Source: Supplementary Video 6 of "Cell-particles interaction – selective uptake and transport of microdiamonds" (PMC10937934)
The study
The authors add micron-sized particles (fluorescent diamonds or latex beads) to cultured mouse embryonic fibroblasts (MEF 3T3), follow what cells and particles do by live imaging and staining of fixed cells, and test the role of motor proteins of the myosin family.

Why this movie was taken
It belongs to the experiments on myosin-II. Cells were treated with Blebbistatin (20 µM), a selective inhibitor of non-muscle myosin-II, and about 45 min later carboxylated diamonds of nominally 1 µm (5 µg/mL) were added. Red is the fluorescence of nitrogen-vacancy centres in the diamonds; the cells appear in a grey transmitted-light image and no cell structure is labelled. Single panel, widefield microscope, 40× oil objective, 37 °C and 5% CO2. One frame every 10 min; the printed clock runs from 0 to 530 min. How clock zero relates to the addition of drug or particles is not stated. Scale bar 10 µm.

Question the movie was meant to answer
When myosin-II is inhibited, what happens over time to the shape of the cells, and to the diamonds on and around them?

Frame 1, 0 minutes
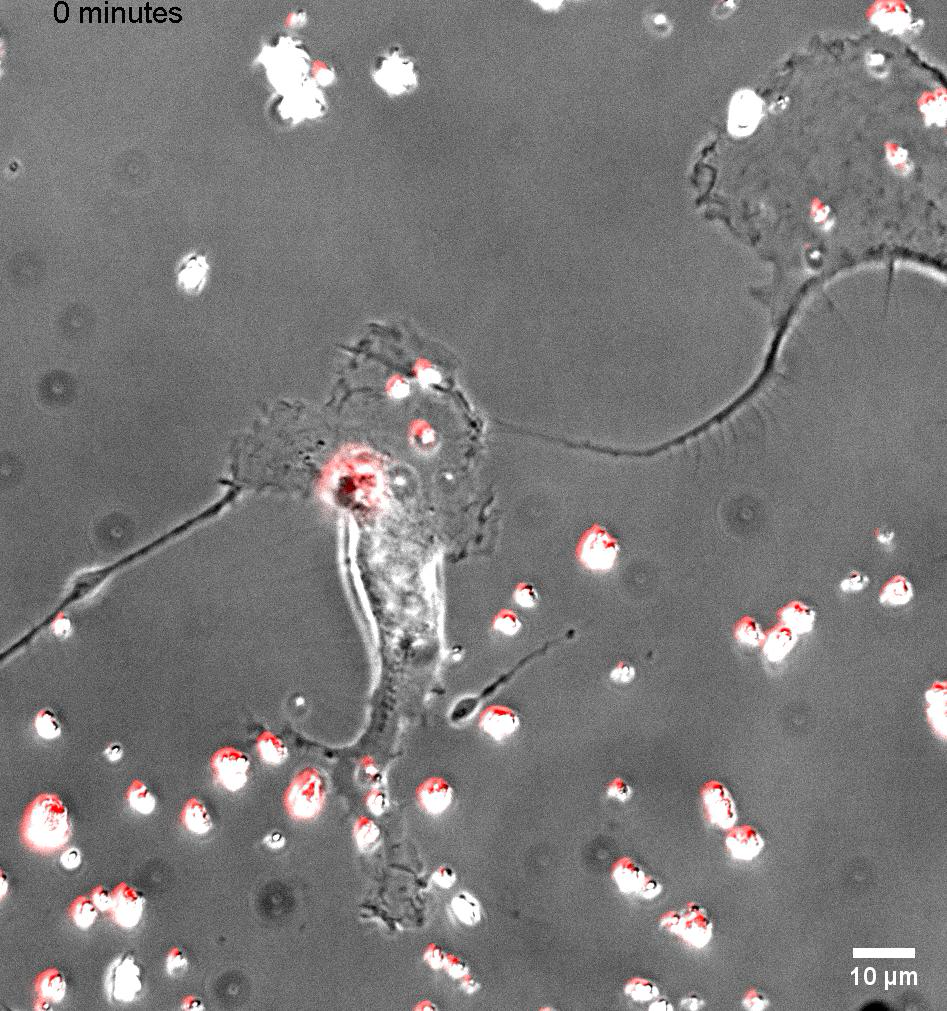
Fibroblasts crawl by two coupled processes: actin polymerisation pushes a flat lamella outward, while non-muscle myosin-II pulls on actin filaments to tension the cortex, drive part of the rearward actin flow and retract the rear. Particles that stick to the surface can be carried rearward by that flow and may be engulfed. Blebbistatin holds myosin-II in a weakly actin-bound state but spares actin assembly, so the experiment asks what protrusion does without contraction, and whether diamonds are still gathered and taken up.

The cells already look under-contracted. The central cell has a thick, bright-edged body with ruffled lamellae at several ends, so protrusion persists, while a long, beaded process trails from its left side. The neighbour spreads a broad ruffled sheet and tapers into a thin process that reaches the central cell's margin, with fine retraction-fibre-like threads along it. Such unretracted tails are typical of blebbistatin-treated fibroblasts, though there is no untreated cell here for comparison. A small teardrop with its own thread, lying apart, is possibly a shed cell fragment.

Most diamonds lie on the bare substrate. A few sit over the lamellae, and one larger, blurred cluster lies at the central cell body, probably above the focal plane; whether any are internalised cannot be told.

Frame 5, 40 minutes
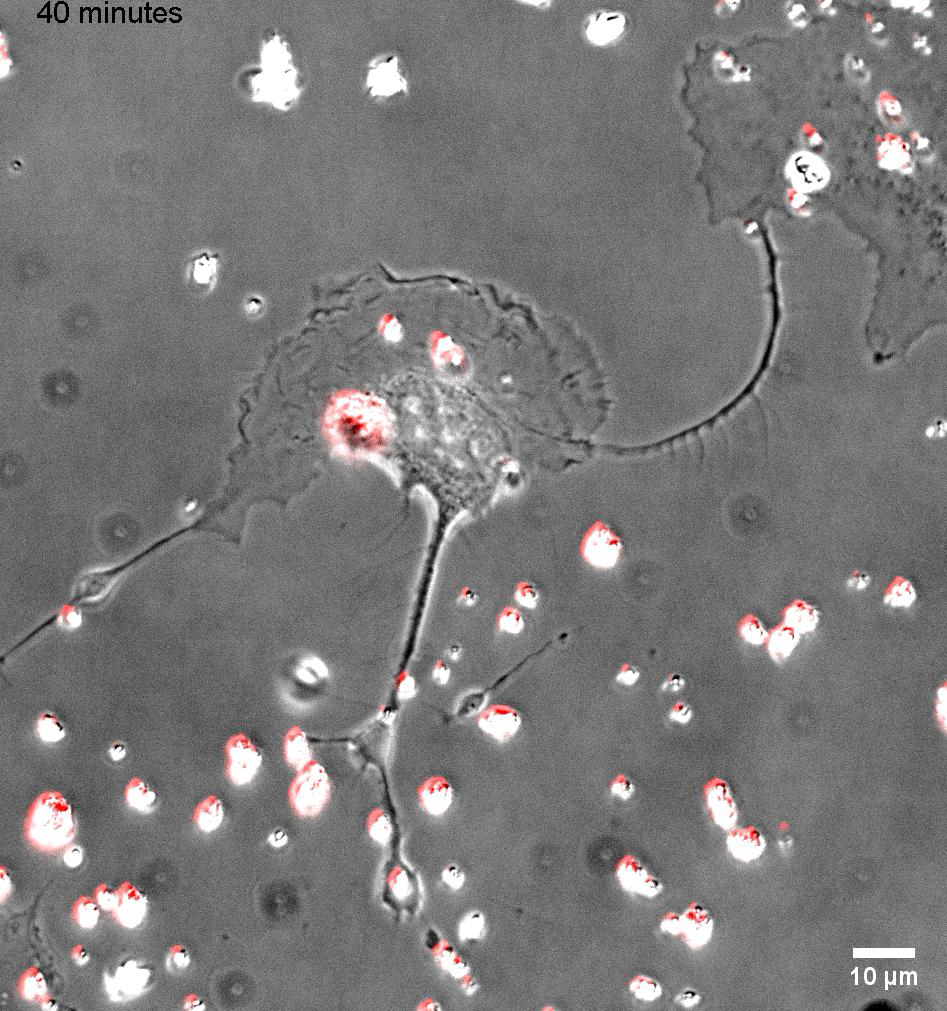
The central fibroblast has become polarised: its lamellae have merged into one broad fan, and its front has advanced while the body followed. Actin assembly probably drives the fan, since protrusion does not need myosin-II. The rear is only partly released. The thick body pulls out of its lower end, which is drawn into a thin tail still anchored by a side branch and a shrunken foot, now holding a diamond. The rear of the body thus moves about 30 µm without the tail detaching, consistent with weak contractility, with passive stretch probably narrowing the tail.

The diamond cluster travels about 10 µm with the body while diamonds on bare glass stay put, so it is attached to the cell or inside it. A diamond on the tail also moves about 10 µm bodyward between 20 and 40 minutes. On the neighbour, a large particle with no visible diamond fluorescence moves about 14 µm inward from the lamella edge, mostly in the first 30 minutes. Inward transport therefore persists, possibly by polymerisation-driven actin flow: in other 3T3 cells 50 µM blebbistatin slowed surface beads only slightly (PMC5299216). The neighbour also extends a new lobe while keeping its long process.

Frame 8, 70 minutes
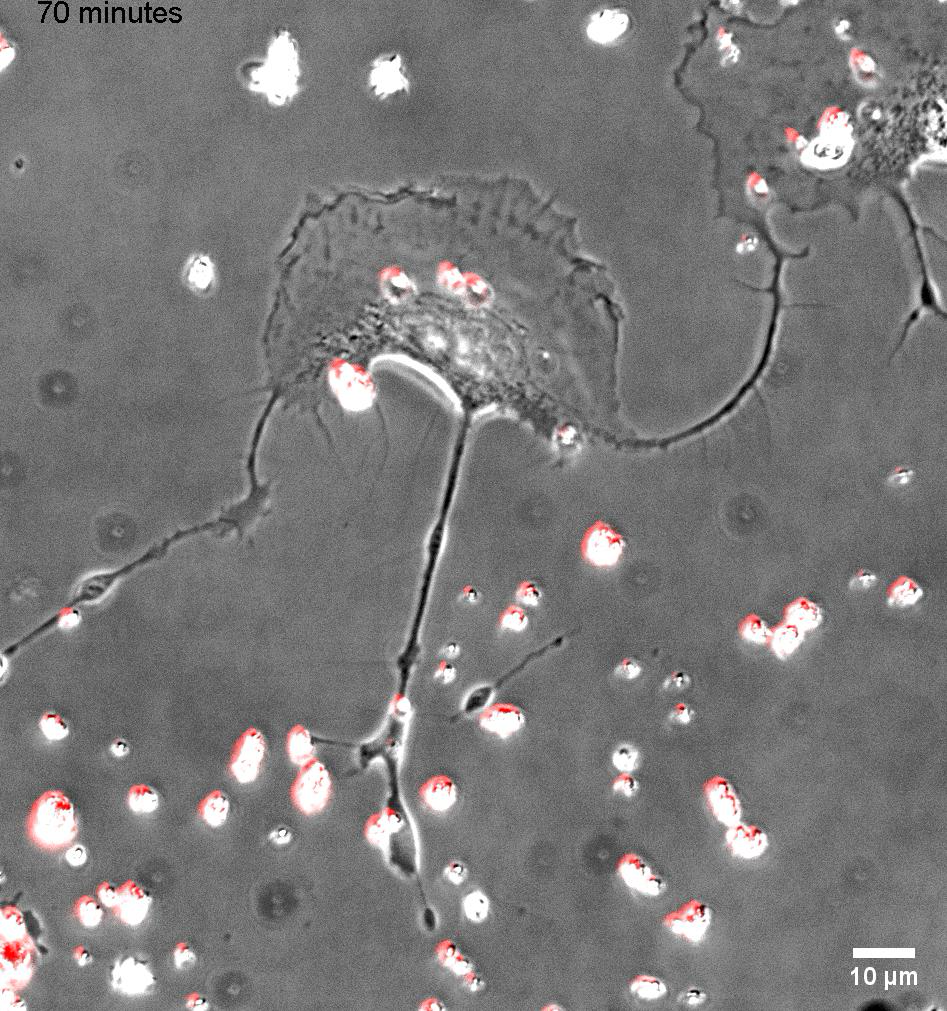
Both fibroblasts keep moving by protrusion, but leave adherent ends behind as stretched processes. The central cell's front advances about 14 µm, and its thick rear margin follows as a concave arc trailing fresh retraction fibres. Its tail lengthens by about 16 µm between body and side branch without detaching. The foot does give way in part: from 50 minutes its swelling slips several µm bodyward, leaving a fine thread to a small pinned tip, and its diamond travels about 10 µm with it to lie beside another.

Sheet withdrawal is fast and incomplete: between 60 and 70 minutes the central cell's left wing collapses into a bent thread with a small spiky patch still attached, and the neighbour's lobe becomes a branched process. Membrane tension and forward pull probably gather the sheet where adhesions let go; residual myosin activity is not excluded.

The lamellar diamonds ride forward just ahead of the nucleus, while the large cluster lags to the rear margin. In the neighbour, a fluorescent cluster joins the large particle beside the incoming granular body, whereas another diamond apparently shifts outward. Gathering thus continues, but transport is not uniformly inward.

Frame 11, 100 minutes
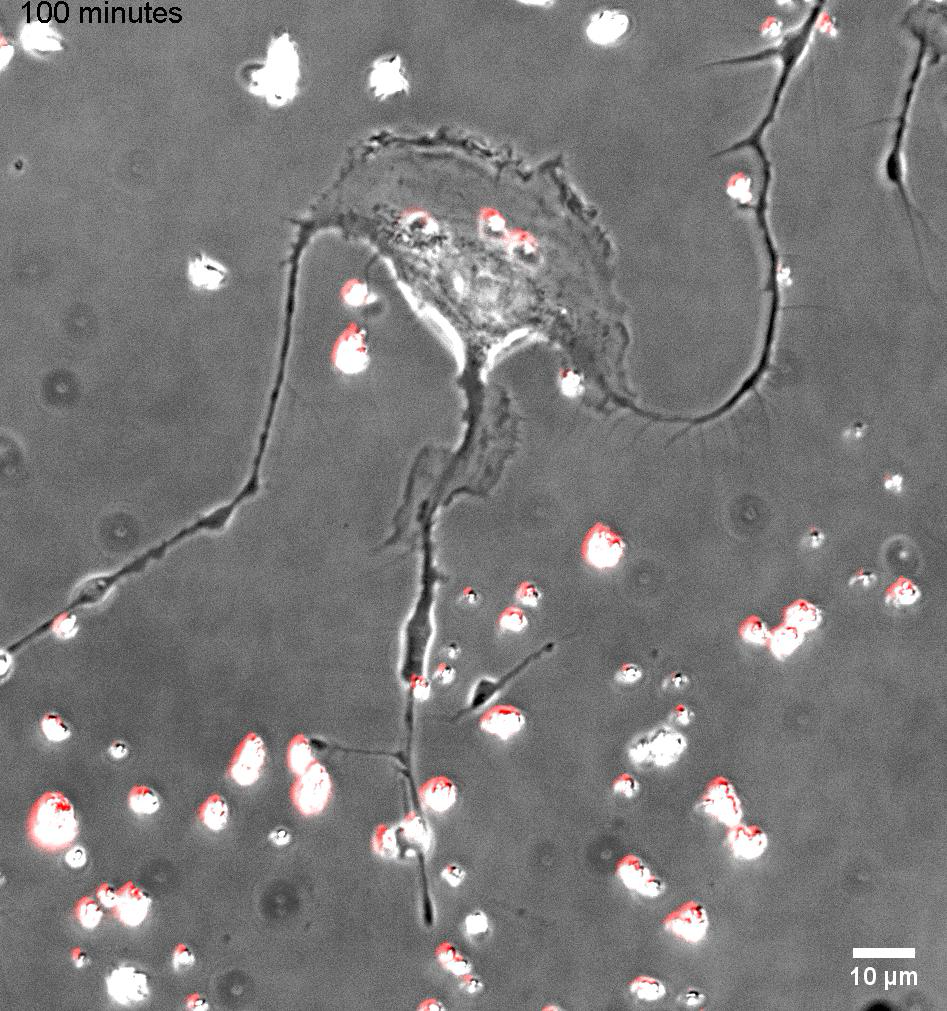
The fibroblasts keep translocating without freeing their old ends, and the central cell now protrudes from its tail as well. Its front gains about 9 µm while its left flank collapses into a process, mostly by 80 minutes. Small ruffles sprout on the upper tail at 90 minutes and become thin sheets on both sides by 100. In other cells myosin-II contractility helps confine protrusion to the front, so its loss probably lets actin assemble here. Farther down, a swelling lies closer to the body and the shaft beneath it has thinned, suggesting that cytoplasm drains upward while the tip stays anchored.

The large diamond cluster is on bare glass by 80 minutes as the rear margin passes it, so it was probably only surface-bound; the lamellar diamonds travel on with the cell near the nucleus.

The neighbour leaves the view by 100 minutes, carrying its large cluster and drawing out two processes. Detachment, rather than forward movement, still seems limiting.

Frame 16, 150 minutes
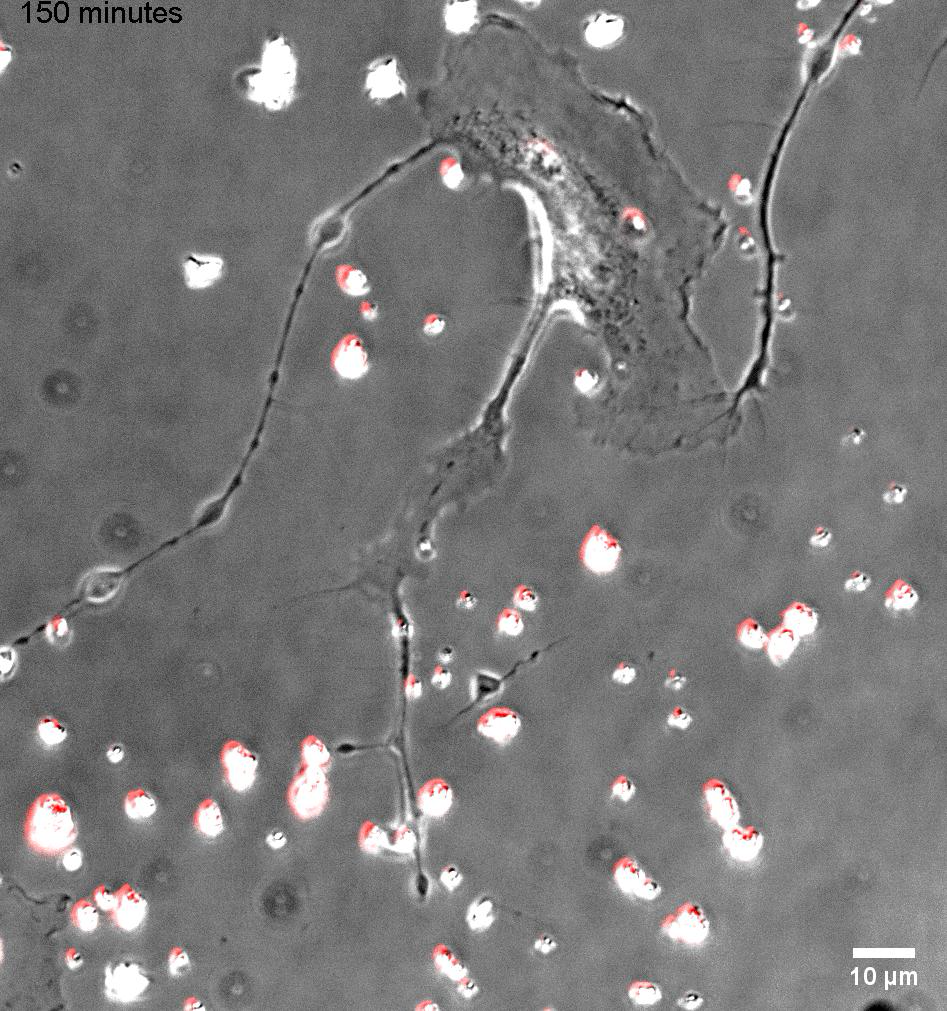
Detachment remains the slow step, but some old ends now slip. The central fibroblast's front advances nearly 20 µm and the cell elongates diagonally, while a second sheet spreads about as far along the neighbour's thread, which may guide it. Its left wing flares until 130 minutes and collapses by 140, extending the left process rather than freeing it.

The tail sheet spreads to about 130 minutes, then thins and narrows to a spiky remnant. The neck above it stretches to roughly 20 µm, and the swelling below empties by 120, probably into the sheet. The tail tip and side-branch foot then retract about 5 µm each, and one neighbour process shortens out of view. Elastic tension or residual myosin activity could drive this slow release.

Of three diamonds near the nucleus, one slips to the rear margin and is just outside by 150 minutes, still creeping after the cell as if tethered. The other two ride with the body but separate from 6 to about 18 µm as it elongates, so gathering is not stable. Another cell enters the field.

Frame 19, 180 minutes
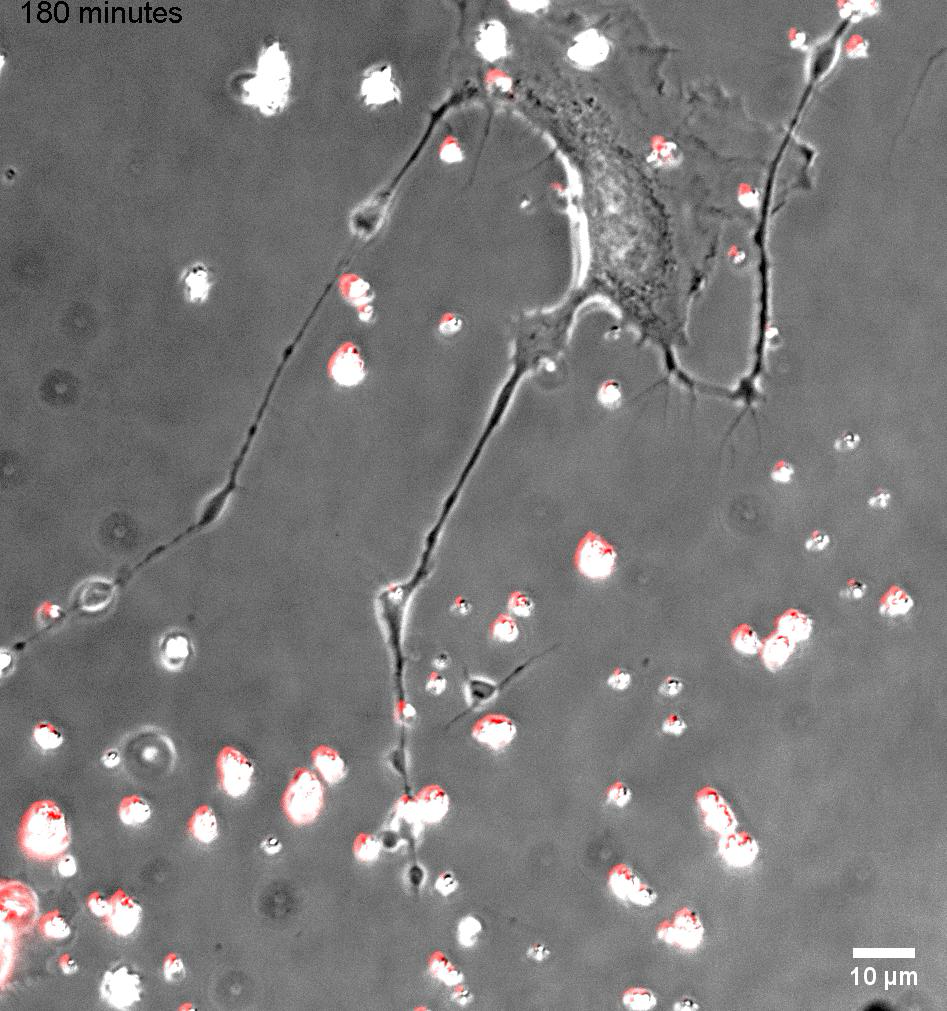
The central fibroblast keeps advancing while its side extensions collapse, reabsorbing membrane and cytoplasm without freeing its main tail. The tail sheet condenses into a swelling by 160 minutes. That swelling moves about 7 µm toward the body by 170, then gives way to a small flap at the tail's base, so its contents probably return to the cell. The shaft becomes nearly straight, suggesting tension from forward pull; its side branch is absorbed by 170, yet its tip stays anchored.

The sheet along the neighbour's thread holds until 160, then collapses into a thin bridge with retraction fibres. Failing adhesions plus membrane tension, or residual myosin activity, could explain this. The left process also straightens.

The two cell-borne diamonds each move about 13–14 µm with the cell but separate to about 28 µm, one now near the left process's base. The trailing diamond stops following after 160 minutes, consistent with a lost tether.

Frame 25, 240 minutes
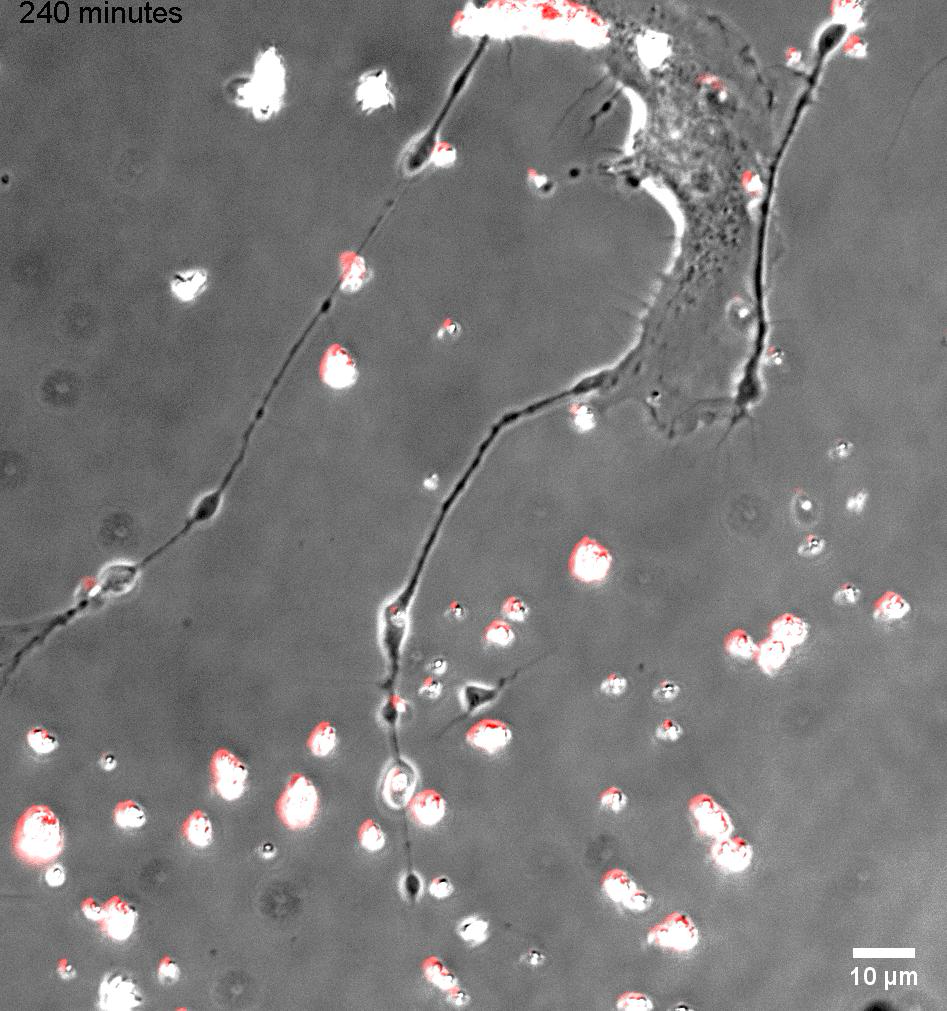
The central fibroblast now protrudes toward its former rear. From about 200 minutes a sheet grows roughly 20 µm from its lower end, between the tail and the neighbour's process, perhaps using the thin bridge as a scaffold. The body still shifts away from the tail tip, so the cell stretches between two spreading ends; weak contractility probably fails to confine actin assembly to one front.

The flap at the tail's base narrows to a spindle by 190 minutes and merges into the new sheet's corner by 240, bending the shaft. Near the tail's anchored tip, the foot remnant and its diamond draw together from 210 and round up by 240 into one swelling with the diamond at its centre, already about 7 µm nearer the body. The diamond is thus probably wrapped by the tail, though not proven enclosed. The left process's swelling also moves about 12 µm bodyward after 200.

Diamond handling varies. A rear-margin process pushes one about 7 µm outward by 200 minutes, then beads and leaves it. A lamellar diamond rides about 13 µm with the cell. A large aggregate enters along the cell's upper margin from 190, and a clump without diamond fluorescence, motionless on the glass until 170, now rides about 10 µm with the cell.

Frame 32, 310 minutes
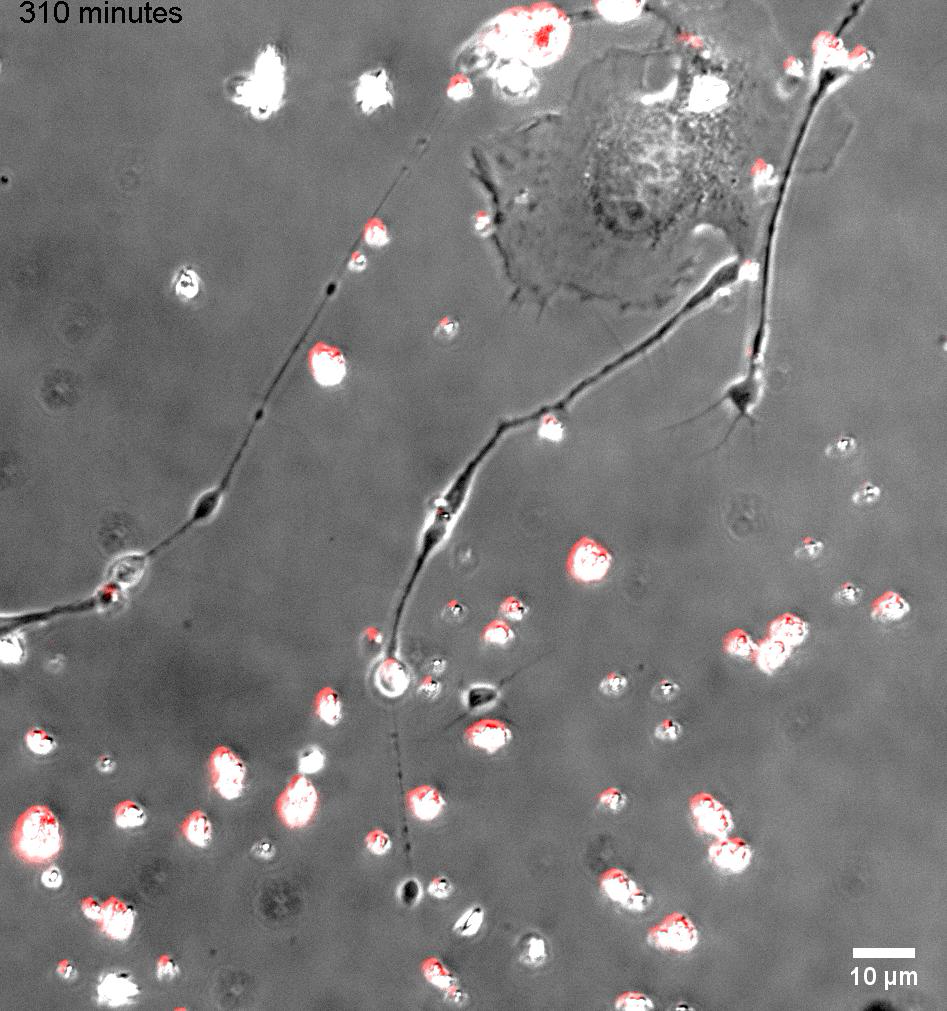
The central fibroblast has switched its main protrusion from the old lower sheet to its concave rear margin. Spiky processes there at 250 minutes become a ruffled sheet by 260, then a broad fan reaching roughly 25 µm out by 310. The granular nuclear region shifts into it as the lower sheet shrinks from 250 and becomes the tail's thick base by 290. Competition for membrane or actin could link the two, and inhibited myosin-II probably leaves the former rear permissive for protrusion.

Tail retrieval continues without tip release. The round swelling with a diamond at its centre travels about 17 µm toward the body over these 70 minutes, roughly 0.25 µm/min, and an elongated swelling above it moves about 20 µm, mostly after 270; a beaded thread remains to the anchored tip. The diamonds are thus carried with returning cytoplasm, on or inside the process. The left process's upper swelling withdraws toward the cell by 280, a diamond following about 11 µm; the remaining thread seems disconnected.

The fan's edge reaches a substrate diamond by 280, but its later identity is uncertain, so uptake is unproven.

